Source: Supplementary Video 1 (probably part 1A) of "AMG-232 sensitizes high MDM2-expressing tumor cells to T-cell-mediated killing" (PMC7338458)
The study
The authors grow human ovarian clear cell carcinoma lines with wild-type p53 (OVTOKO, OVMANA, TOV-21G) together with human cytotoxic T-cells (TALL-104) and test what the protein MDM2 in the tumour cells does to T-cell killing.

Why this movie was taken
It is an example of the co-culture assay. Tumour cells were grown overnight in a chamber-slide, then T-cells in suspension were added, two per tumour cell, with 1 µM ethidium homodimer-1, a dye that cannot enter intact cells and marks dead cells red. Cells are in greyscale with the red signal overlaid. The legend mentions a red arrow pointing out a T-cell. The file opens with a title card; the picture is a strip between black bands. Images were taken every 10 or 15 min for 8 or 12 h; which applies here is not stated. No clock or scale bar is visible in the frames checked. Which tumour line is shown is unsure, and no drug or siRNA is mentioned.

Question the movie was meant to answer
What happens to tumour cells cultured with T-cells, and where and when, if at all, does the red dye appear?

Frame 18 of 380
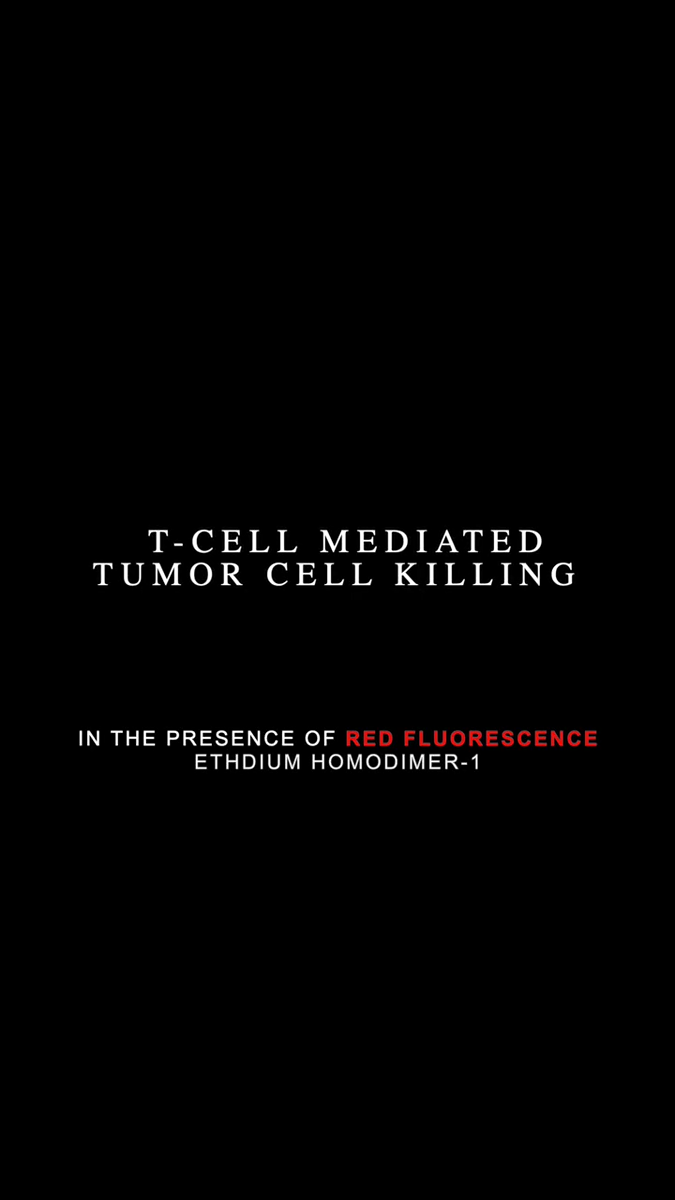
The system pairs adherent ovarian clear cell carcinoma cells with TALL-104 cytotoxic T-cells, which are added in suspension at two per tumour cell and must settle, crawl and touch a target before they can kill it. TALL-104 is known from other work as a leukaemia-derived line that kills many tumour cells without the usual MHC restriction. Cytotoxic T-cells generally form a tight synapse and release perforin and granzymes; perforin lets granzymes into the target, where they start apoptosis, and death-receptor ligands can add to this. The tumour cells carry wild-type p53, which MDM2 normally binds and marks for degradation, so the wider study asks whether MDM2 alters how readily they die.

Ethidium homodimer-1 reports a late step: it stays outside intact cells, and fluoresces strongly on binding DNA once the plasma membrane fails. Signal could therefore lag the lethal contact, and a dying T-cell would stain too, so the stained cell's identity matters.

No cells are visible yet: this frame is a title card naming T-cell-mediated killing and the dye. It states the authors' interpretation, but the starting health of the tumour cells, any T-cell contacts and any background death remain unknown.

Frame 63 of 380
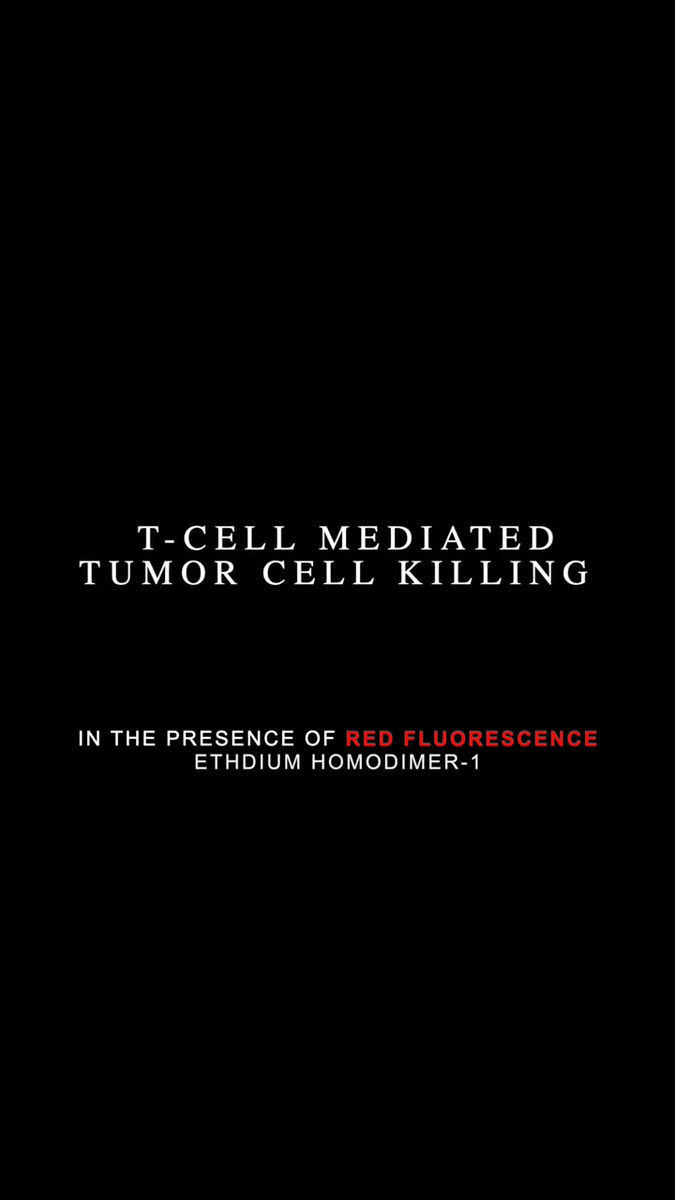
The tumour cells and T-cells are still out of view: the title card stays up throughout this interval, so the co-culture has shown no contact, death or dye entry yet. These frames are not culture time, so they cannot be counted toward the delay between T-cell addition and killing; that clock can start only with the first image of cells, and even then an unknown time may have passed since the T-cells were added.

When the cells appear, the useful baseline will be how many tumour cells are spread and attached, whether T-cells already touch them, and whether any nuclei already hold ethidium homodimer-1. Cells stained at the outset would have lost membrane integrity before filming, perhaps through handling or spontaneous death, and could not be credited to a T-cell attack seen in the movie.

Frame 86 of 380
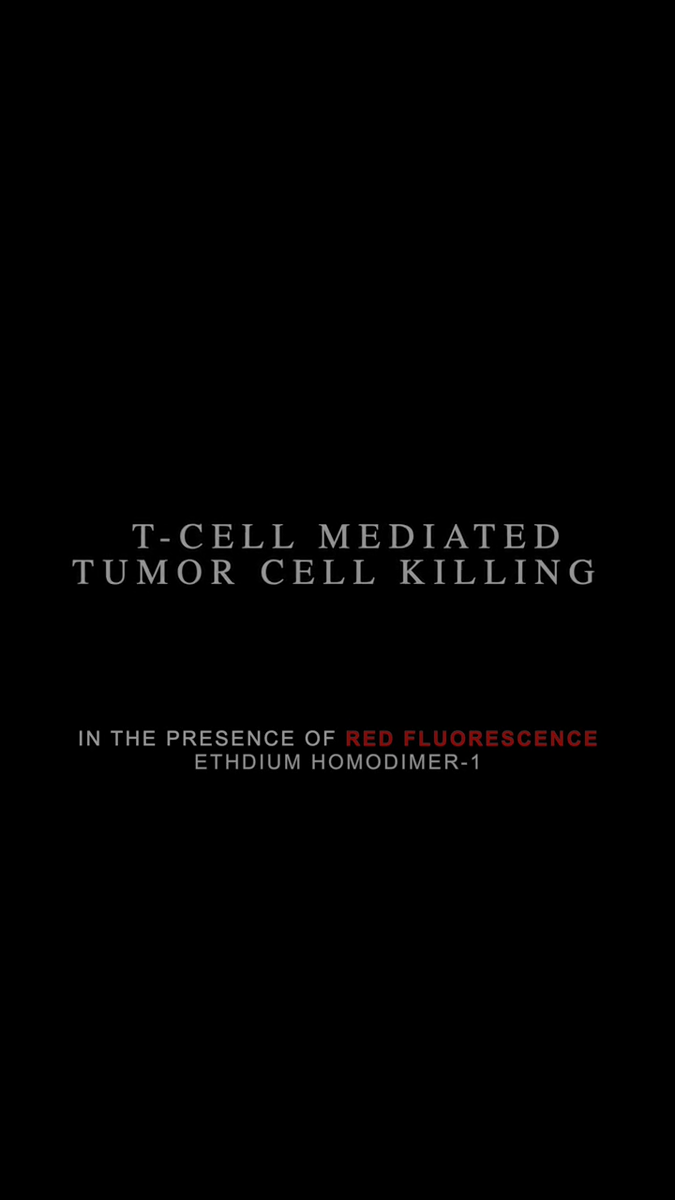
The tumour cells and T-cells remain unseen: the title card is only fading out, so the dimming of its lettering says nothing about ethidium homodimer-1 or cell death, and the co-culture has yet to show a contact or a stained nucleus.

Once cells appear, the order of events will matter more than the dye alone. In other cytotoxic T-cell systems, a target killed through granzymes typically rounds up, shrinks and blebs while its membrane still excludes such dyes, and stains only when the membrane fails later; a target whose membrane is breached heavily by perforin can stain within minutes, with swelling instead. With images 10 or 15 min apart, the fast route could look like a single step, while the slow one should show a shape change several images before staining. Which of these, if either, operates here is still open.

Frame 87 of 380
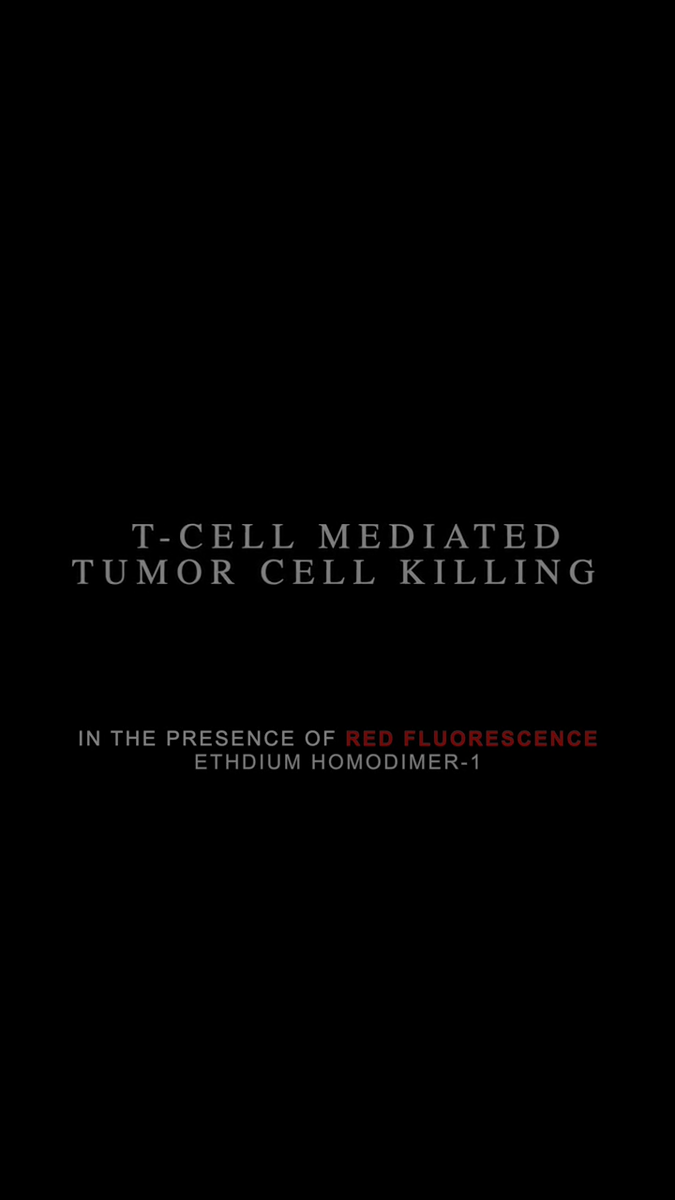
The tumour cells and T-cells are still hidden behind the fading title card, so this one-frame step adds no evidence of contact, shape change or membrane failure, and the system's state is exactly as unknown as before.

One limit on what follows is worth setting now. The T-cells outnumber the tumour cells two to one at seeding, so by chance alone many tumour cells will probably have a T-cell beside them, and a stained nucleus next to a T-cell would not by itself show killing. Stronger evidence would be a T-cell that arrives, stays attached and is followed by collapse and ethidium homodimer-1 entry in that same target, while untouched neighbours stay spread and unstained. Without a tumour-only culture alongside, those untouched neighbours would be the main internal check on spontaneous death or light damage.

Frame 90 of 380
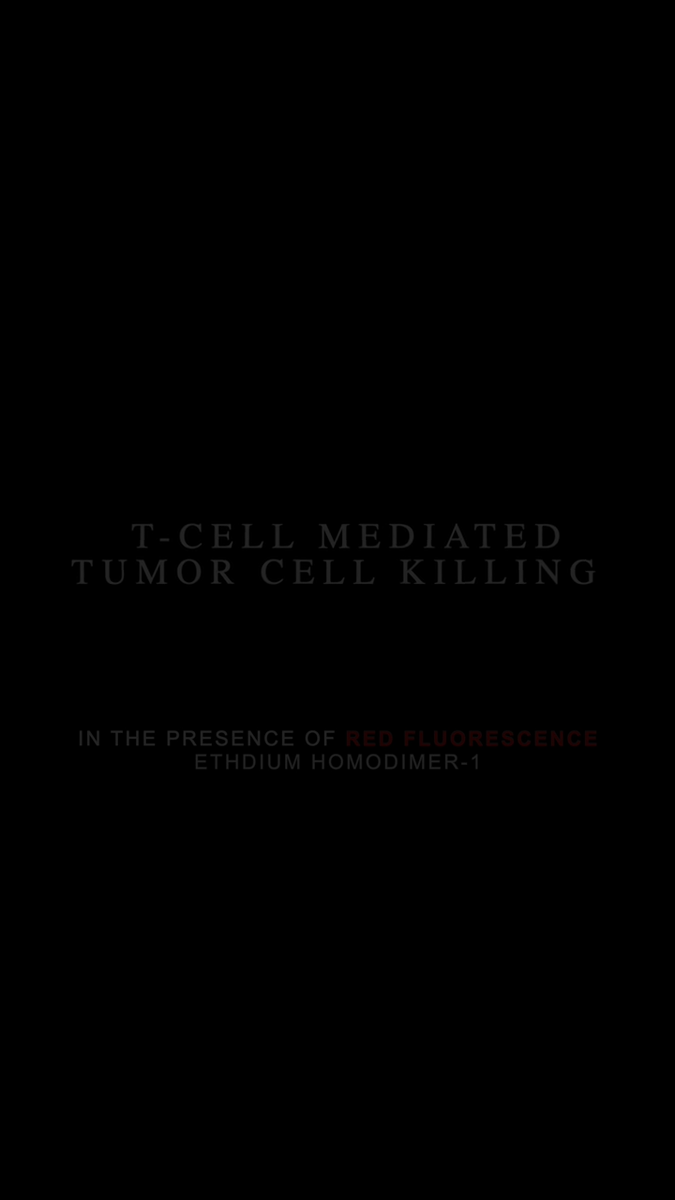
The co-culture has still not come into view: the title card is almost gone, with no tumour cell, T-cell or stained nucleus behind it. The contact, shape change and membrane failure needed to judge killing therefore remain unobserved, and the fade carries no information about ethidium homodimer-1.

When cells do appear, telling the two types apart will come first. Attached carcinoma cells are generally large and flattened, whereas TALL-104 cells, like other lymphoid cells, should be much smaller and rounder, and mobile. That distinction could weaken as death proceeds, because a tumour cell that rounds up and sheds blebs can leave small round bodies resembling T-cells. Following each cell back to its earlier shape will be the safer way to decide whether a stained nucleus belongs to a target or to an attacker.

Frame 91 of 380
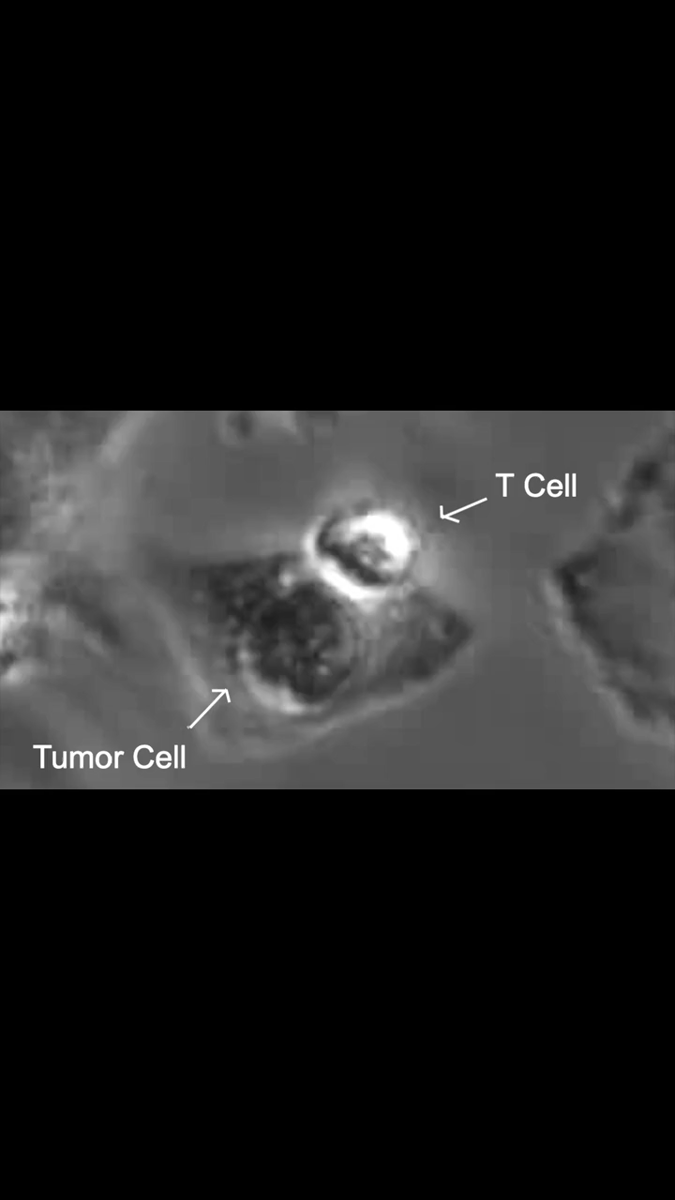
The T-cell is already at its target in the first view of the culture: the labelled lymphocyte lies against, or partly over, the upper margin of the labelled tumour cell. How long it has been there is unknown, since its arrival was not filmed. A cytotoxic T-cell at this range could be forming a synapse, but a still image cannot separate that from chance settling, and the bright halo around the T-cell hides the interface.

The tumour cell still looks attached, with a broad, angular, tapering outline and a rounded, granular central region that is probably the nucleus and surrounding cytoplasm. Neither cell shows ethidium homodimer-1 signal, so there is no sign yet that either membrane has failed, though early granzyme signalling would be invisible to this dye. The T-cell is much smaller, rounder and brighter, as expected, so the pair can be told apart. The neighbouring cells are also unstained and can serve as internal comparisons.

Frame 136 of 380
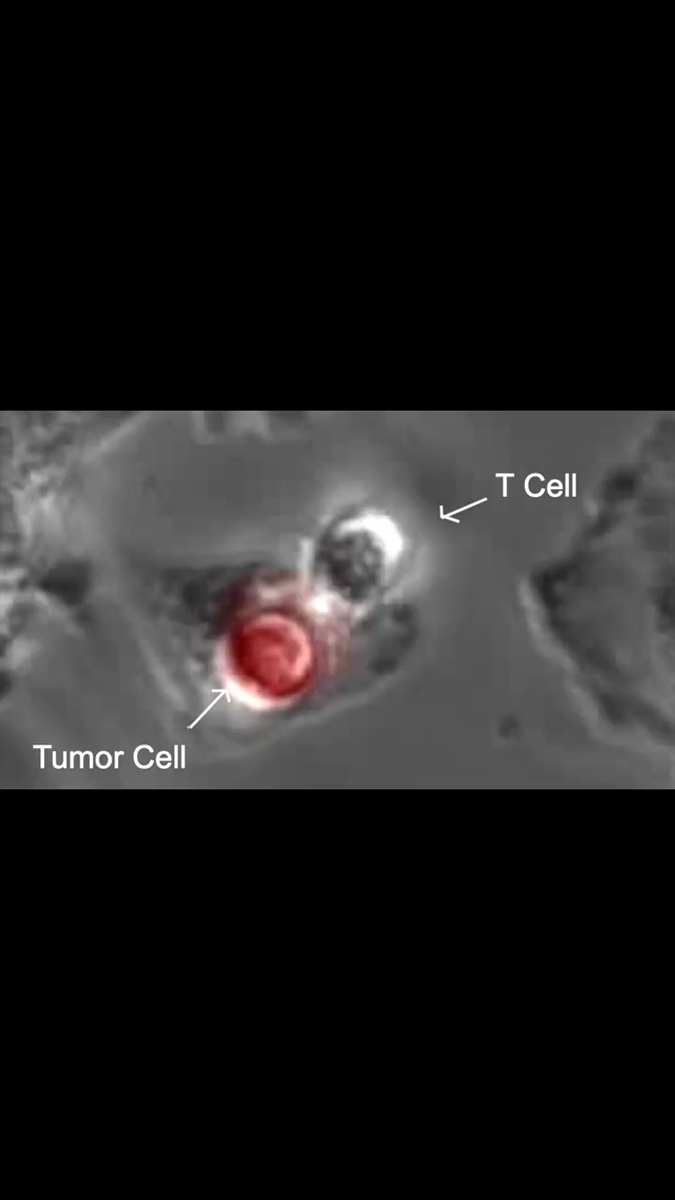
The tumour cell loses membrane integrity while the T-cell stays beside it. Ethidium homodimer-1 first tints its nucleus in the very next image, one 10 or 15 min step after the unstained one if no images were skipped. It rises over three more images, then levels off, perhaps only because the display saturates. The stain fills the round central body, confirming that its core is the nucleus. That nucleus becomes smaller, smoother and rounder, and keeps shrinking after the stain levels off, so its DNA is probably packing more tightly. Fainter signal around it may be dye bound to cytoplasmic RNA, or out-of-focus glow.

The cell stains while still largely spread, without obvious blebbing or detachment beforehand; its tapered tip blunts in the same image that dye appears. That order favours an early, outright lytic breach over slow apoptosis with late leakage. Perforin is one candidate, although at the lower doses that deliver granzymes purified perforin lets in little of a similar dye (PMC3171411). Damage before filming cannot be excluded: one set of non-lymphoid targets died 1.8 ± 1.5 h after T-cell binding (PMC8410835).

The T-cell and visible neighbours remain unstained, which argues against widespread death. A bright body, probably another T-cell, shows over the neighbour across the gap in one image only. Contact followed by death fits T-cell killing, but one pair cannot prove it.

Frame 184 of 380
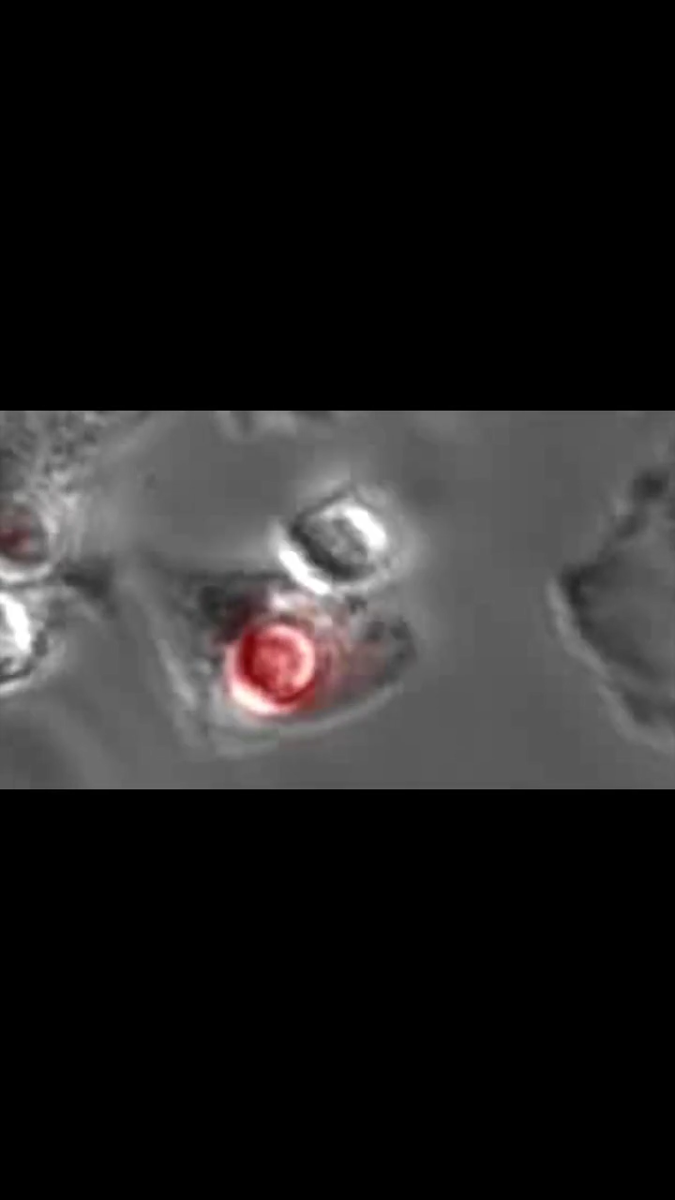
The tumour cell has become a corpse while its T-cell stays alive and mobile. The T-cell shuffles outward along the dead cell's margin, then swings back and lengthens, excluding ethidium homodimer-1 throughout. It has loosened its position but not left. Such lingering has a precedent: T-cells killing cultured fibroblast-like targets often stay engaged with the dead body after the kill (PMC8410835). Residual adhesion or delayed release of the synapse could explain it here.

In the tumour cell, the nucleus stays compact with little further shrinkage, so condensation is probably near its end; its stain holds constant, but a saturated display could hide further binding. Faint stain spreads into the cytoplasm toward the tapered side, as expected if dye is reaching RNA in an opened cell. The outline remains spread, without detachment or break-up into apoptotic bodies, which still fits early membrane failure better than classical apoptosis.

A second, rounded cell at the left edge, beside a bright granular cell, begins to show faint stain partway through and slowly gains more, so the neighbours are no longer all unstained. With most of it out of view, it could be a tumour cell or a T-cell, and killing or background death.

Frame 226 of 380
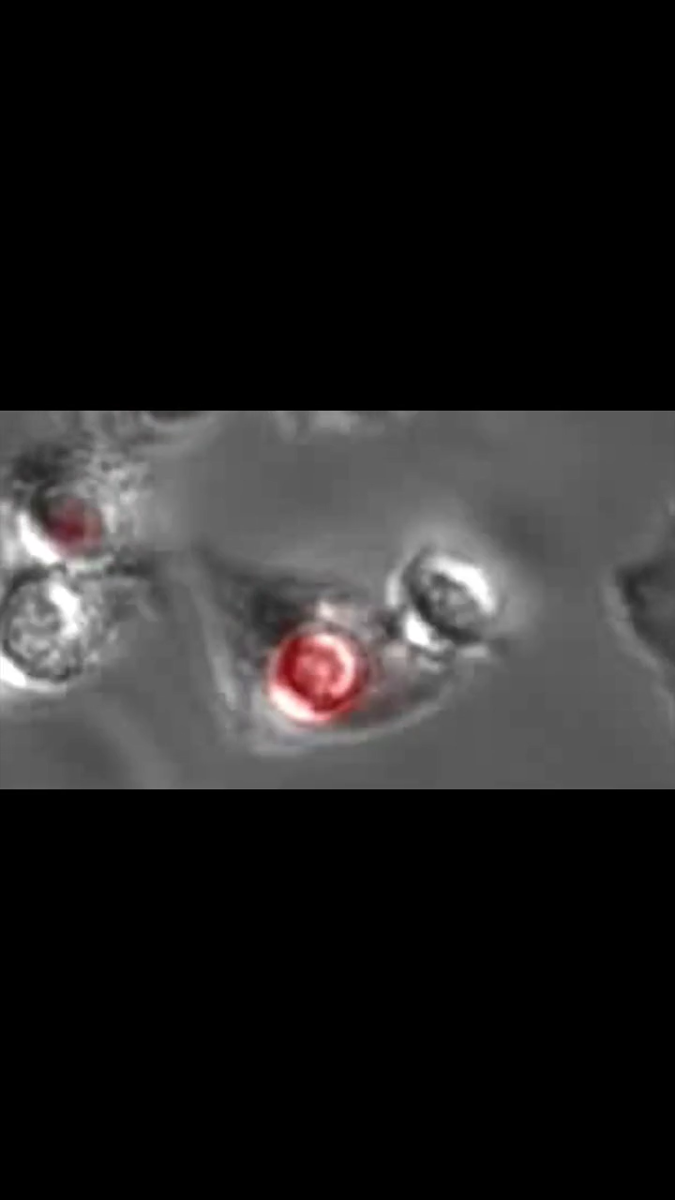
The T-cell keeps working its way round the corpse without leaving it. Allowing for drift of the whole field, it moves along the dead cell's upper margin to its far end, then elongates over that end. Its changing shape and lack of ethidium homodimer-1 show a live, motile cell that has survived the encounter. The persistent contact could be residual adhesion or probing of remaining surface ligands; a fresh lethal synapse on a target already dead would achieve nothing.

The tumour cell's nucleus holds its size and strong stain, and its body stays attached without breaking up, so membrane failure has left a stable remnant rather than apoptotic fragments.

The second dying cell goes on taking up dye. Drift brings it further into view, and once its compact, rounded body is wholly visible its stain still strengthens, apart from a dip in the last image that may be a focus or display change. This gradual filling over many images contrasts with the first tumour cell, which reached full signal within about four, so its membrane may be leaking more slowly or dye may be reaching it less freely. Its size is close to that of a T-cell and of the corpse's shrunken nucleus, so a dead attacker remains as possible as a shrunken target. The granular cell touching it still excludes dye.

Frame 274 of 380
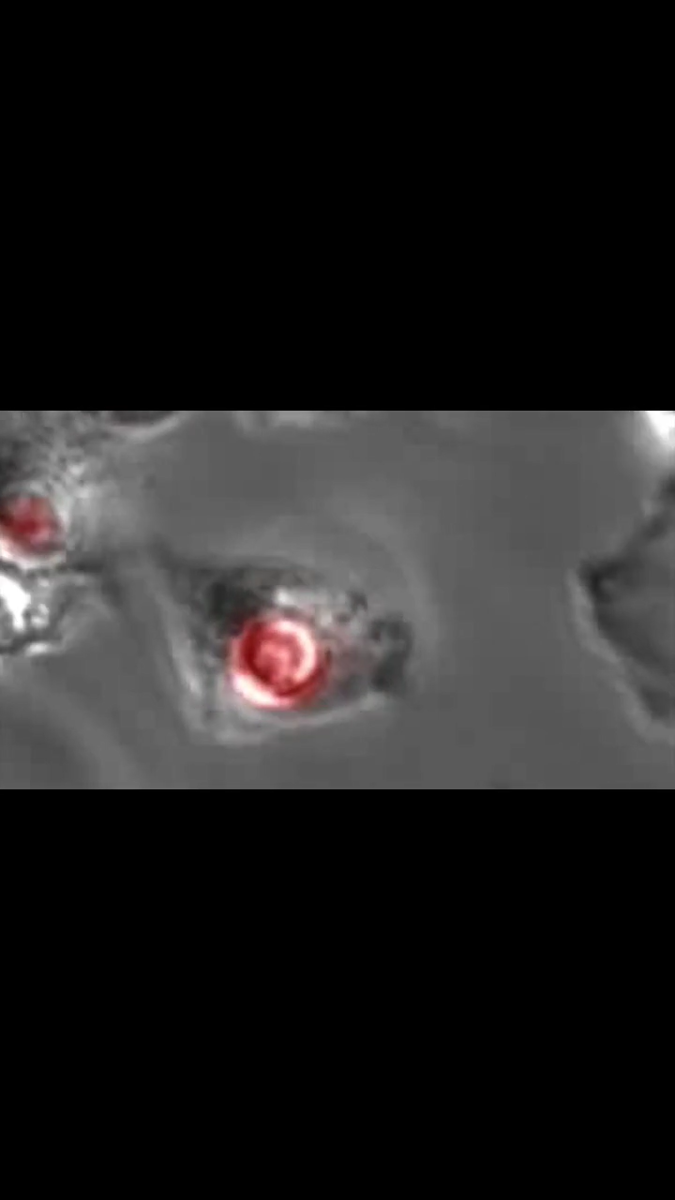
The T-cell now releases the corpse and moves to a new potential target. After covering the dead cell's far end, it lets go, crosses the open gap between one image and the next, so within 10 or 15 min if none were skipped, and stretches out to touch the neighbouring spread cell. It then rounds up against that cell's upper margin and moves along it until almost out of view. The fast crossing after hours of lingering fits the detach-and-search behaviour of cytotoxic T-cells that can kill serially. No second kill is shown, however: the visible part of the neighbour keeps its shape and excludes ethidium homodimer-1.

The corpse's far end is still smooth and rounded when the T-cell has gone; two images later it collapses to a blunt, ragged, dark edge. A cell with no working membrane cannot repair or rebuild its cortex, so this is probably late passive collapse of cytoplasm, perhaps weakened by the T-cell's pulling. A faint dome-shaped outline now stands off the upper margin; it could be a swollen, very thin membrane or only an optical halo. The nucleus stays compact and strongly stained.

The second dead body's stain recovers from its dip and stays strong. The granular cell beside it repeatedly changes shape and briefly extends a process, so it is alive and could be another T-cell attacking there or an unsettled tumour cell, although it looks somewhat larger than the T-cell seen leaving.

